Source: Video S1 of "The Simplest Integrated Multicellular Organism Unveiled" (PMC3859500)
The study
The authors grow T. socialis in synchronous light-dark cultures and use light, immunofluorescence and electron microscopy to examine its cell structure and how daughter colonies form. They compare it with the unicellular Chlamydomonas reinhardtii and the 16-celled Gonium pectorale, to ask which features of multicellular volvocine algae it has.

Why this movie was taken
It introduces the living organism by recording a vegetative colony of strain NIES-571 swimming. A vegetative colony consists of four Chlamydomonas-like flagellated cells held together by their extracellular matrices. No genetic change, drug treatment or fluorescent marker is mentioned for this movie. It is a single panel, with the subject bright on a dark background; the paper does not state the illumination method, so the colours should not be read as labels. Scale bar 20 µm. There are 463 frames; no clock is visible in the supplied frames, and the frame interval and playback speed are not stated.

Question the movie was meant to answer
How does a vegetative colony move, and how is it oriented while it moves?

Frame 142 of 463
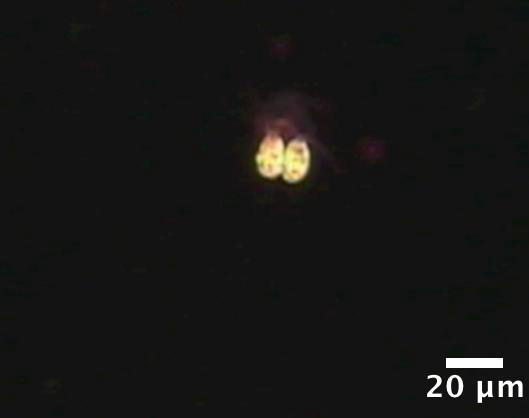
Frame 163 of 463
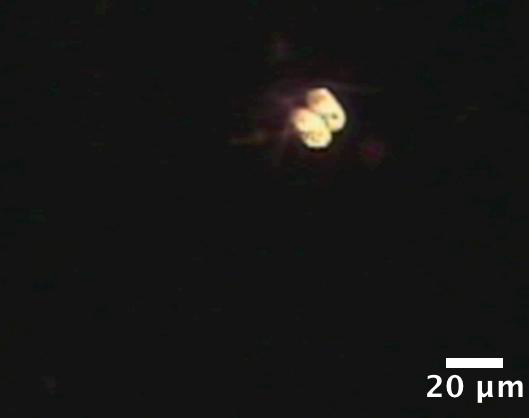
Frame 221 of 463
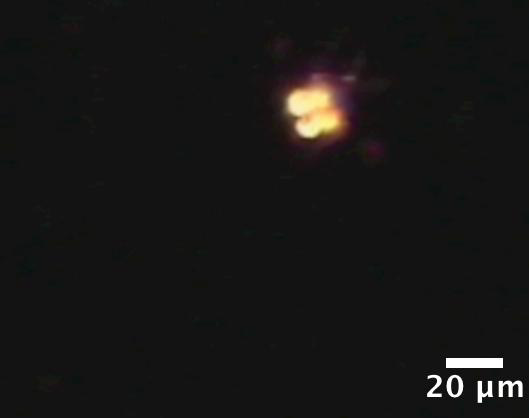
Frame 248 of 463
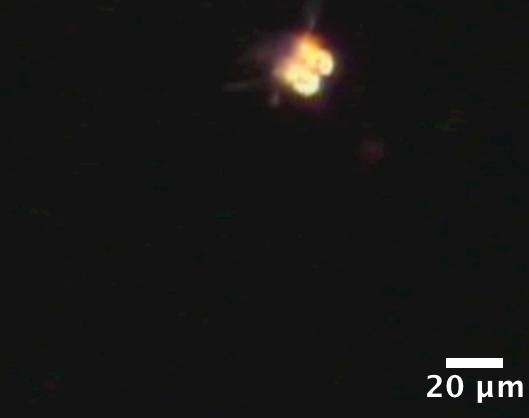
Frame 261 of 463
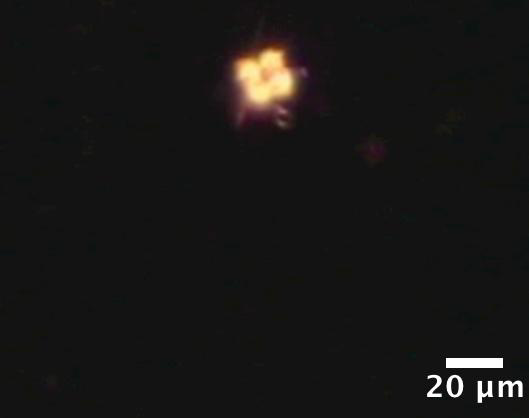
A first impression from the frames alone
The colony switches between turning without rolling and swimming nearly straight with continuous rolling. Seen: at 133-163 the same two bodies and the groove between them stay in place while the anterior-posterior axis swings. At 400-430 the grooves cross the visible side in one sense, about a quarter turn every 15 frames, and the path is nearly straight. The roll is therefore variable and not a fixed by-product of colony shape. Established: rolling averages out unequal thrust in other microswimmers. Inference: the four cells change beat slant or relative strength, or a nearby surface suppresses roll. A four-celled colony that can engage or lose its roll would have a simple steering mode that the background does not mention. Only one colony is shown.

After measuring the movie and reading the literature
One four-celled alga does not always roll
In the one colony filmed, the same cells kept facing the camera during two slow episodes in which the body swung round and slid partly sideways, and it rolled steadily when it finally swam off fast and straight; whether its flagella or the nearby glass caused this is untested.

What could not be tested comes first. The movie shows one colony, with no known wall distance, no stimulus and no resolved flagellar beats, so the cause of what follows is open. The one crude test of uneven flagellar force was negative: the flagellar halo is no more lopsided in the locked stretches (6, 13 and 8 degrees) than in the final run (7 degrees).

Tetrabaena is a flat square of four cells with flagella on one face. The source paper says it swims flagella-first as the colony rotates. Is rotation about the long axis, here called roll, always present?

In this colony it is not. With every side-on frame turned so the flagella point up, the groove between the near cells marks roll. In frames 134-165 the body axis swings by 127 degrees while the groove does not drift (0.00 px/frame, CI -0.125 to 0.00). In frames 393-432 the same method finds steady drift in one sense, and two-body and diamond views alternate, a quarter turn in about 14 frames. Frames 1-58 form a second slow episode, with one step of about 45 degrees; part of it is blurred and slow roll is not excluded there.

The first reader's pairing with path shape does not hold. Across unselected side-on windows, constancy of view goes with low speed (rho -0.72 to -0.85) and with sideslip (0.73 to 0.84), but not with total turning of the path (0.20 to 0.29). In frames 136-150 the path heading does not change although the body swings. In frames 104-134 the colony rolls while its path curves, and the sense of that roll is not secure. Sideslip survives when the axis is taken from body shape alone: 81, 75 and 44 degrees in the locked stretches against 8 in the final run.

So roll, speed and forward alignment change together in this colony. Weak, uneven or obstructed flagellar force is the simplest account, and Gonium and Chlamydomonas theory supply the ingredients. Contact with glass could do the same; equal sharpness does not exclude it. This strain is known to stop spontaneously by changing its flagellar waveform and showed no significant phototaxis, so steering is unsupported. Euglena provides the documented precedent for switching between forward rolling and sideways turning.

The source figures opened (1, 3, 4, 6, S1) do not show swimming. The useful test is to film many colonies at high speed in deep and shallow chambers, recording each cell's beat, roll and wall distance. Roll loss far from glass would rescue the idea; roll loss only at glass would end it.

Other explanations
(a) Chamber effect: contact or near-contact with glass suppresses roll and makes the colony pivot about the optical axis. For: in the locked stretches the rotation is about the optical axis, and sideslip of 75-87 deg in 1-58 is odd for a free swimmer. Against: equal sharpness in 134-165 and 393-432 gives no sign of a depth change, but the operator may have refocused and contact is invisible. About 35% as sole cause; not testable here.
(b) Active switching between a turning and a rolling gait, as in Euglena. For: two slow episodes and a threefold speed difference. Against: one colony, intermediate behaviour at 104-134, beats unresolved, no stimulus. About 8%.
(c) Hidden roll by aliasing or four-fold symmetry. Against: needs 90 deg per frame, against about 6.5 deg per frame in the final run, and would blur the groove. Under 2%. Slow hidden roll of some tens of degrees remains possible in 25-58 only.
(d) Viewing geometry, a steady 3D helix seen from changing directions. For: the colony tips after about 150 and depth is unseen. Against: in 134-153 body height is 48 px, as in the final run (47), and the groove still does not drift. About 5%.

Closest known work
Nearest in organism: PMC8547699 (opened, text only, movies not seen). Same strain; 137 +/- 27 um/s; no significant phototaxis; a spontaneous stop by ciliary waveform change with recovery. Left as new: stretches without roll with sideslip, not mentioned in the passages read. Correction PMC13456279 (opened) does not alter this.
Nearest in behaviour: PMC11588070 (opened). Euglena switches between a forward rolling beat and a sideways-turning beat under light; there the beats were imaged and light-driven, here neither.
PMC7616084 (opened): Gonium, uneven flagellar force gives helical paths by transverse force and torque; its colonies spin as they swim.
PMC7617974 (opened): Chlamydomonas roll comes from a nonplanar beat; without tilt the model only yaws; living cells roll constantly at 1-2 Hz.
PMC7616082 (opened): Pyramimonas turns off subsets of flagella, giving torque imbalance and curved tracks; no roll loss in the passages read.
PMC9683786 (opened): confined algae slow and circle along walls; relevant to the chamber rival.
What is left as new is small: one colony of a four-celled species in which roll was absent in slow, slipping stretches.

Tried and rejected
Four-fold silhouette phase as a roll measure: mixes body elongation with roll in side view; in face-on frames (200-300) the square turns about 4 deg/frame, but spin and precession cannot be separated. Drift in 104-118: weak peak (0.38), opposite in sign to the final run, reported but not interpreted. High 7-frame correlations at 180-300 and 350-385: not counted, colony face-on. Roll against path turning over unselected windows: no reliable link with total turning, so the first reader's pairing of roll with curvature is dropped in favour of speed and sideslip. Halo offset from the body axis as a test of uneven flagellar force: negative; its sign leans toward the turn in 25-58 and 134-165, but this was noticed afterwards and the offsets are about as small as in the final run. Real speeds: 3.0 um/frame would be about 90 um/s only if 30 frames/s, which is unknown. Wall distance from focus: equal sharpness does not exclude contact.

